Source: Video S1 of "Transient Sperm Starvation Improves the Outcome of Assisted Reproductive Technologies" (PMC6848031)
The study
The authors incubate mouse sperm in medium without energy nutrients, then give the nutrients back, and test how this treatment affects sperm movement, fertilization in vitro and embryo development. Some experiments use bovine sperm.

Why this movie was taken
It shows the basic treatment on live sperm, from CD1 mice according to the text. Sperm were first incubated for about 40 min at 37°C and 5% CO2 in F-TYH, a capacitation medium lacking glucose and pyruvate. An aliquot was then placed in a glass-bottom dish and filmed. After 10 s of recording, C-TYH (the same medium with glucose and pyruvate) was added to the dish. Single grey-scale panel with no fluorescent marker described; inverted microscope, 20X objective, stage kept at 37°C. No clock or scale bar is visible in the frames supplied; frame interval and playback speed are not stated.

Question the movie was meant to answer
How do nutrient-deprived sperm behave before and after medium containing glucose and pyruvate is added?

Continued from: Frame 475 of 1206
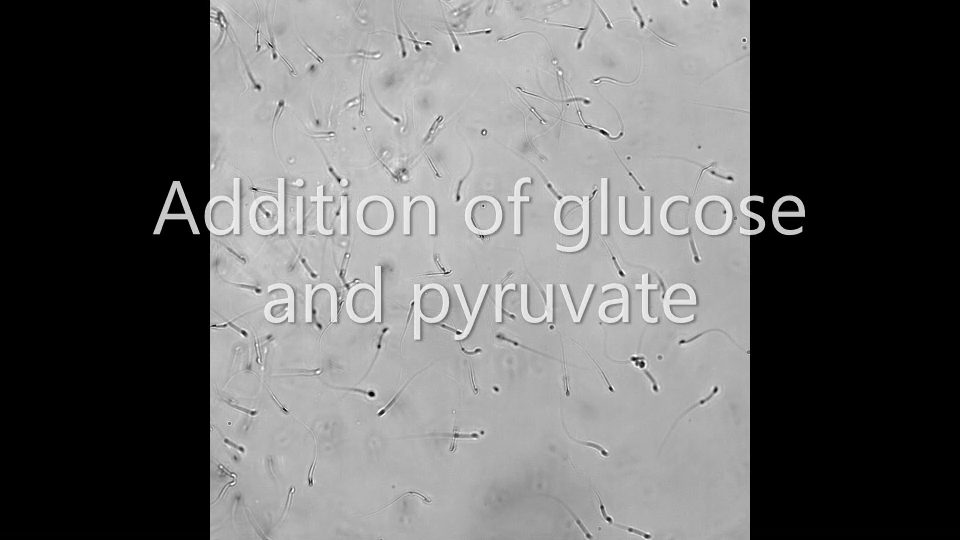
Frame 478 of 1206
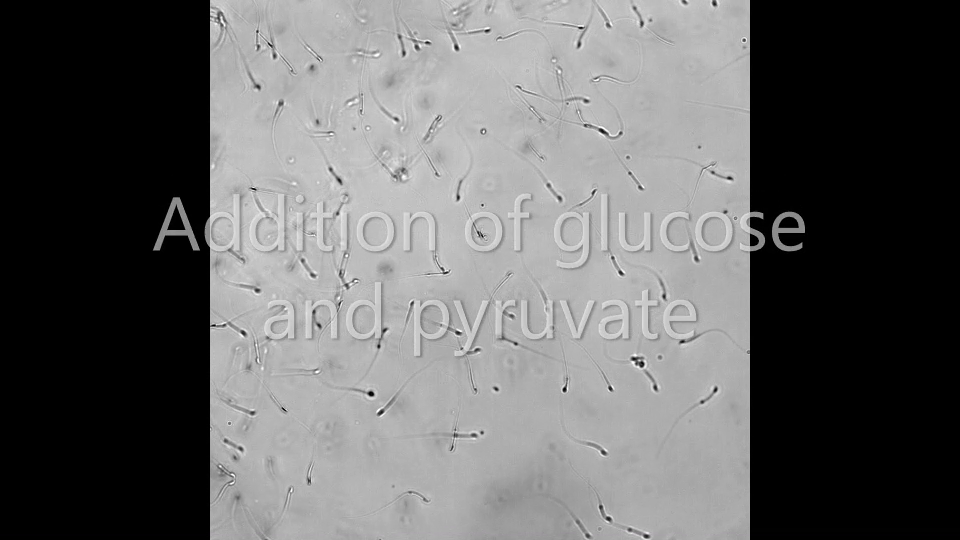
Most sperm are still arrested, and rescue has not spread through the population. The hooked sperm in the upper right, the crossed pair and nearly all cells beside the fading caption keep their bends and spacing. Cells around mid-field that seem new are only being uncovered.

The left sperm of the side-by-side pair carries its head past the straight position toward the opposite side while its partner stays put, so its slow beat continues. One cell of the lower-right pair deepens its bend a little more. The long-tailed sperm at lower left looks straighter and fainter behind its head, but heads and midpieces elsewhere also change contrast without moving, so tilting or a small focus change could account for that. These slow beats could run on scarce or newly made ATP. They do not yet exceed the motile minority seen before C-TYH, and cannot be credited to glucose and pyruvate.

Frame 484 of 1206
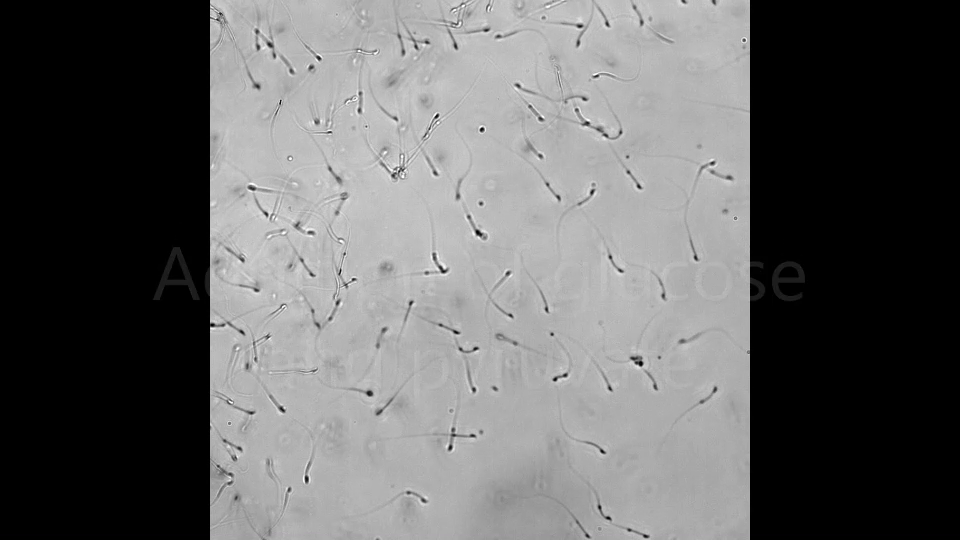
Two sperm are clearly bending their flagella, while most of the population remains arrested. In the side-by-side pair below mid-field, the left cell, nearly straight at first, turns its head sharply inward and its midpiece swings far to one side in a bend that deepens over the interval. Its partner, a few head-lengths away, keeps its bend and place, so flow or a focus change alone is unlikely. In the lower-right pair, one cell's head turns farther outward on a curving midpiece while the other stays straight. The left cell has now bent to both sides more than once since the flow stopped, so dynein is probably driving whole beat cycles in it, though slowly and with almost no progress.

Elsewhere the hooked sperm in the upper right and the crossed pair hold their shapes. Heads and tails sharpen together across the upper left, so a focal shift, rather than tilting cells, probably explains scattered contrast changes.

The bends fit ATP being rebuilt from glucose and pyruvate, but so few slow cells could equally belong to the residual motile minority.

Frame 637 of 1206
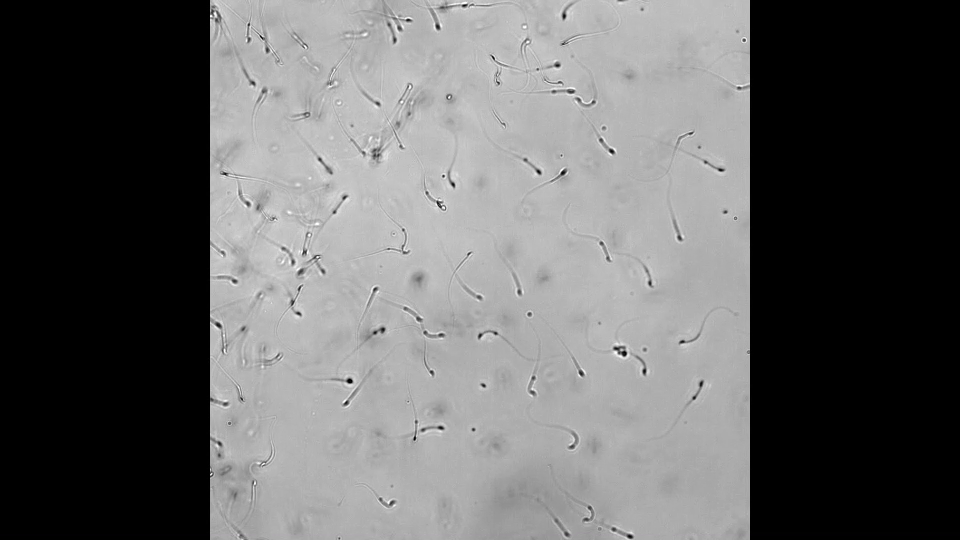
More sperm are now bending their flagella, so recovery is spreading beyond the few that were already active. A sperm below the side-by-side pair goes from a gentle curve to nearly straight and then to a tight hook. A sperm near mid-field arches its head end, straightens and arches again. One of the lower-right pair, already slowly bending, curls its head end back while its partner holds its bend. Nearby, a sperm near the right edge deepens its tail curve and stays roughly in place as its neighbours drift. In the upper right, the hooked sperm keeps its hook, but the sperm whose head touched it bends its midpiece and draws away.

Shared drift or focus shifts cannot explain such differences, so dynein is probably working again in these axonemes, on ATP made from the returned glucose and pyruvate. The share of in-focus heads and midpieces that change markedly over 15 frames rises from a few per cent to about a tenth, against about one per cent or less before refuelling. Residual motility is now a weaker explanation, though not excluded.

The bends are slow and produce little progress. Many neighbours keep their shapes, so recovery, if this is it, is partial and uneven between cells.

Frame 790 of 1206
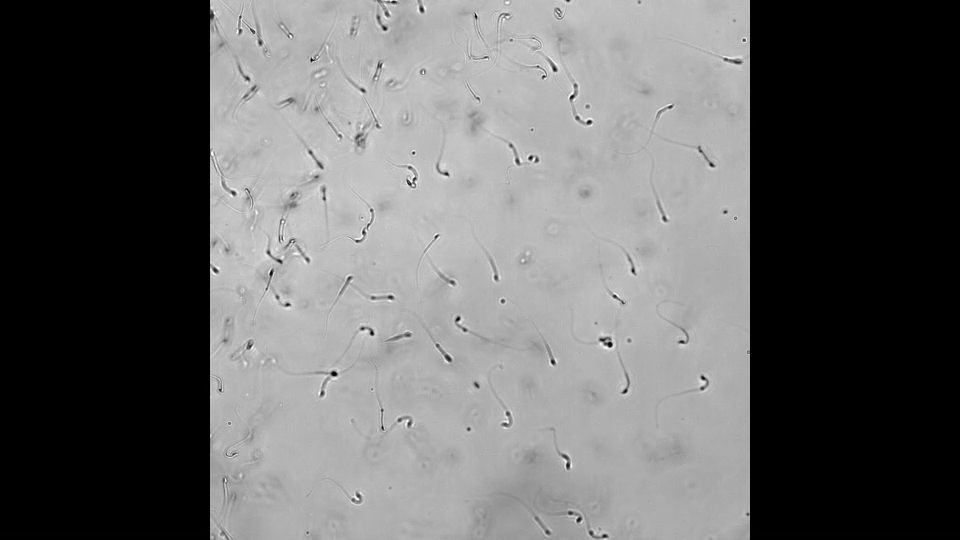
Recovery is spreading: more sperm now bend, straighten and bend again, so dynein is probably being switched on and off along these axonemes rather than folding them once. The right-hand sperm lying head-up hooks, straightens and hooks again, then holds the last hook for dozens of frames. The left cell of the side-by-side pair also alternates between hooked and straighter shapes and moves a few head-lengths from its partner, which keeps its bend, so some bending now yields modest displacement.

Cells that were reference points for arrest join late. In the crossed pair, still until after frame 710, the level sperm curls into a hook and the upright one tilts out of line. The hooked sperm in the upper right opens its long-held curve. A left-of-centre sperm that had held still swings its head end round, and a sperm stuck to debris in the lower right begins to bend. Starting so long after C-TYH arrived, these cells make residual motility a poor explanation and favour ATP rebuilt from glucose and pyruvate.

Much of the dense upper-left population remains arrested, so recovery is staggered, probably reflecting differences in depletion or viability. The deep bends near the head resemble hyperactivated bends known from other work, but hooks held this long fit slow, incomplete restarting better.

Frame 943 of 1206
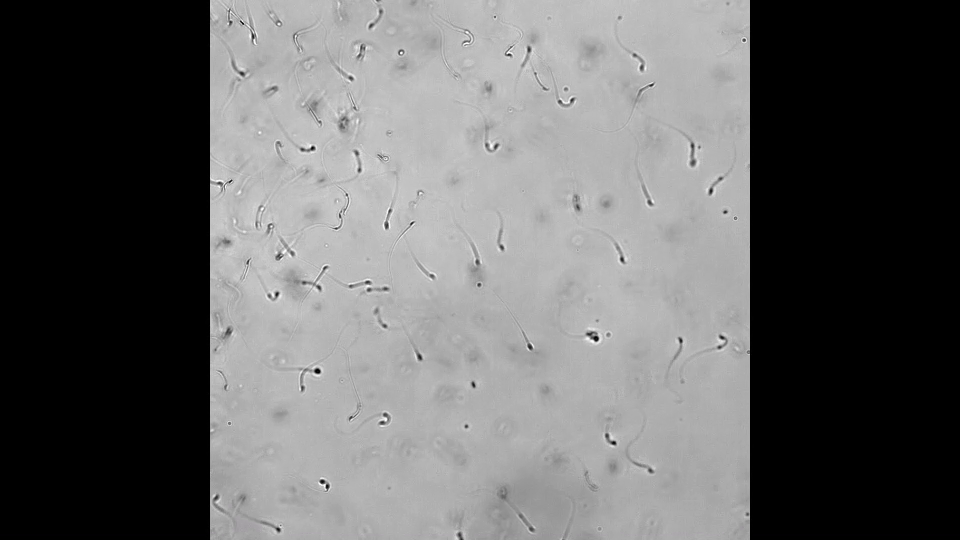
Recovery has moved from bending in place toward swimming: several sperm now travel many head-lengths while re-bending, well beyond the slow leftward drift shared by arrested cells. One crosses about seven midpiece lengths in roughly 100 frames. Left of centre, a sperm separates from a looped partner or remnant, hooks, straightens and moves down past still neighbours. The hooked mid-field sperm uncurls, hooks the other way and leaves its place. Repeated bends with net displacement mean that dynein is probably powering whole beat cycles, presumably on ATP made from glucose and pyruvate. The swimmers swing their heads about every 12 to 18 frames, several times faster than the roughly 60-frame cycle of the sperm that beat during starvation.

Recruitment also reaches the upper-left population. One upright sperm swings its head around and alternates between hooked and straighter shapes, while a straight neighbour that had held still bends sharply near its head only at the end.

The doubly curved sperm keeps its shape, and the crossed pair only deepen or hold their bends without swimming, so restart remains staggered or some cells are beyond rescue. Deep bends in cells that also swim fit hyperactivation somewhat better than mere slow restarting, but the beat pattern is not fully resolved.

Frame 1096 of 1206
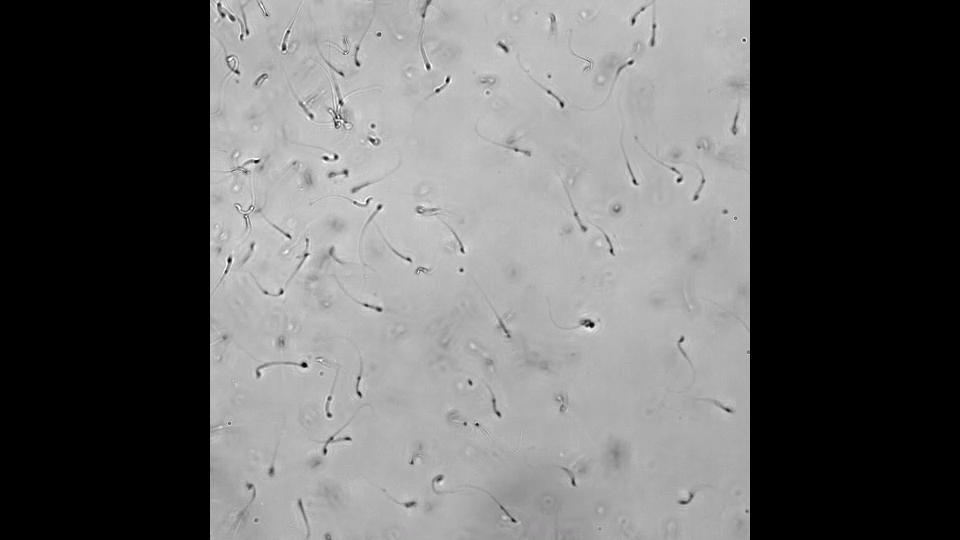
Recovery now involves about half of the visible population: swimming sperm are so common that most cells outside a stationary group cannot be matched from one sampled moment to the next. Over 15 frames, the share of in-focus heads and midpieces that change place or shape beyond recognition grows from roughly three in ten to more than four in ten. In the lower right nearly all the earlier cells are replaced, and left of centre sperm pass among still neighbours in varied orientations, some hooked near the head and others nearly straight. Such turnover exceeds the slow shared drift, so dynein is probably powering sustained beating on ATP made from glucose and pyruvate.

A brief focal shift brings another layer of sperm into view, then the original plane returns. Exchange between depths therefore explains some apparent arrivals, and the joined heads at upper left are partly revealed rather than newly agglutinated.

The paired sperm left of centre, one head-up and one head-down, and several straight cells return with the same bends, so they remain arrested. A doubly curved sperm nearby loses its shape, probably through late recruitment. Hyperactivation remains possible, since hooks alternate with straighter shapes in swimmers, but it is not measured.

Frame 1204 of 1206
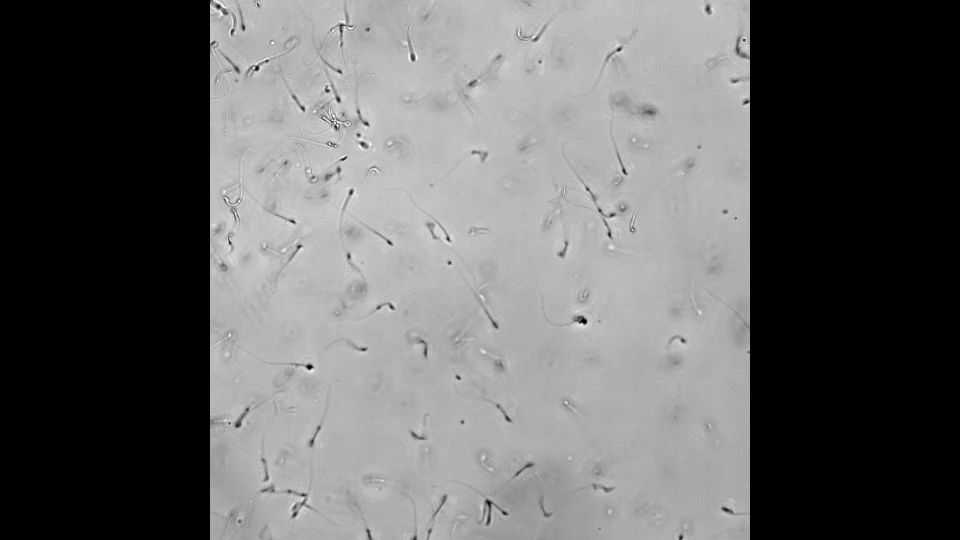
The refuelled population keeps swimming to the end of the movie, while a fixed subset stays arrested. Around the paired sperm left of centre, one head-up and one head-down, nearly every other free cell is replaced from one sampled moment to the next. One hooked swimmer curls the other way as it passes over the pair, then can no longer be matched. The pair, the cell with the debris-laden head and several straight sperm shift together only slightly, so flow cannot explain this traffic. The share of cells changing over 15 frames stays at a little under half, so recruitment has probably levelled off. Dynein in the swimmers is probably supported by continuing ATP production from the added nutrients.

Individual swimmers throw sharp bends near the head to one side and then the other within a few frames, and look nearly straight between bends. This is consistent with hyperactivation in some, though swimming paths and beat frequency would have to be measured to claim it.

The return of widespread movement suggests that starvation arrested many sperm reversibly, as reported for mouse sperm that stop within 30 to 40 minutes but stay alive [PMC8633110]. The stationary sperm may be dead, damaged or adherent. Without a nutrient-free addition, this movie alone cannot exclude a mixing effect or separate glucose from pyruvate.

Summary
Sperm swim when dynein, fuelled by ATP, bends the flagellum. From other work, that ATP comes from midpiece mitochondria and from glycolysis along the tail. With no clock, times are frame numbers. From frame 1 to about 364, after roughly 40 min in F-TYH, most sperm held fixed tail shapes and positions. A small minority still moved, including some agglutinated sperm and one upper-middle sperm that crept forward on a beat of about 60 frames per cycle. The caption appeared around frames 352–358. At 367–370 a field-wide flow, probably from adding C-TYH, swept the cells away. By 373–376 a redistributed, mostly arrested population had settled, although an edit may hide time here. Within about 20 frames one sperm was already bending slowly from side to side, and by 484 a second was too. More cells bent by 637, and between about 710 and 790 cells that had been still since the flow joined them. By 943 several swam, swinging their heads about every 12–18 frames, and by 1096–1204 nearly half of the in-focus cells changed place or shape within 15 frames, beside a stationary remainder. Restored glucose and pyruvate probably let many sperm rebuild ATP and restart dynein, at different times in different cells.

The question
Deprived sperm were mostly immotile, and after C-TYH many began bending, then swimming. The movie shows this sequence clearly: arrest in frames 1–364, disturbance at 367–370, mostly continued arrest with a few slow benders at 376–484, spread of bending at 484–790 and widespread swimming at 943–1204. The share of cells changing over 15 frames rose from about 1% or less to over 40%. It answers the cause only partly. Pre-addition movers, exchange between focal planes and replacement of the original cells prevent a count of rescued individuals, and the first cell to bend after the flow may have been one of the earlier movers. But cells seen arrested long after the addition and then bending, such as the crossed pair and the hooked sperm in the upper right, argue for real recovery. Other work reports that mouse sperm stop within 30–40 min without nutrients, stay alive and move again once fed [PMC8633110]. Without a nutrient-free addition, mixing cannot be excluded, and glucose cannot be separated from pyruvate. Beat rates can be compared only in frames, and hyperactivation and ATP are not measured.

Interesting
1. Recovery was staggered, and some sperm, such as the paired cells left of centre, never restarted. Cells may differ in depletion, nutrient uptake or viability. The staggering is fairly certain; its cause is not. Single-cell tracking with an ATP sensor and a viability dye, under perfusion, would test this.

2. Early bends were deep and close to the head, and some hooks were held for dozens of frames; swimmers later threw similar bends several times faster than the starved movers did. This could be hyperactivation, restart of the midpiece by locally made mitochondrial ATP, or slow, incomplete beating. Starved mouse sperm are reported to carry raised calcium [PMC10466171], which might favour such bends. The shapes are clear; the mechanism is a guess. High-speed imaging with a calcium indicator, CatSper-null sperm, and glucose or pyruvate alone with mitochondrial or glycolytic inhibitors would separate these.

3. A few sperm, including members of agglutinates, kept beating slowly before refuelling. They may hold residual fuel or consume ATP more slowly. Their activity is clear, its basis unknown. Longer starvation, inhibitors of internal fuel use and single-cell ATP measurements would test this.

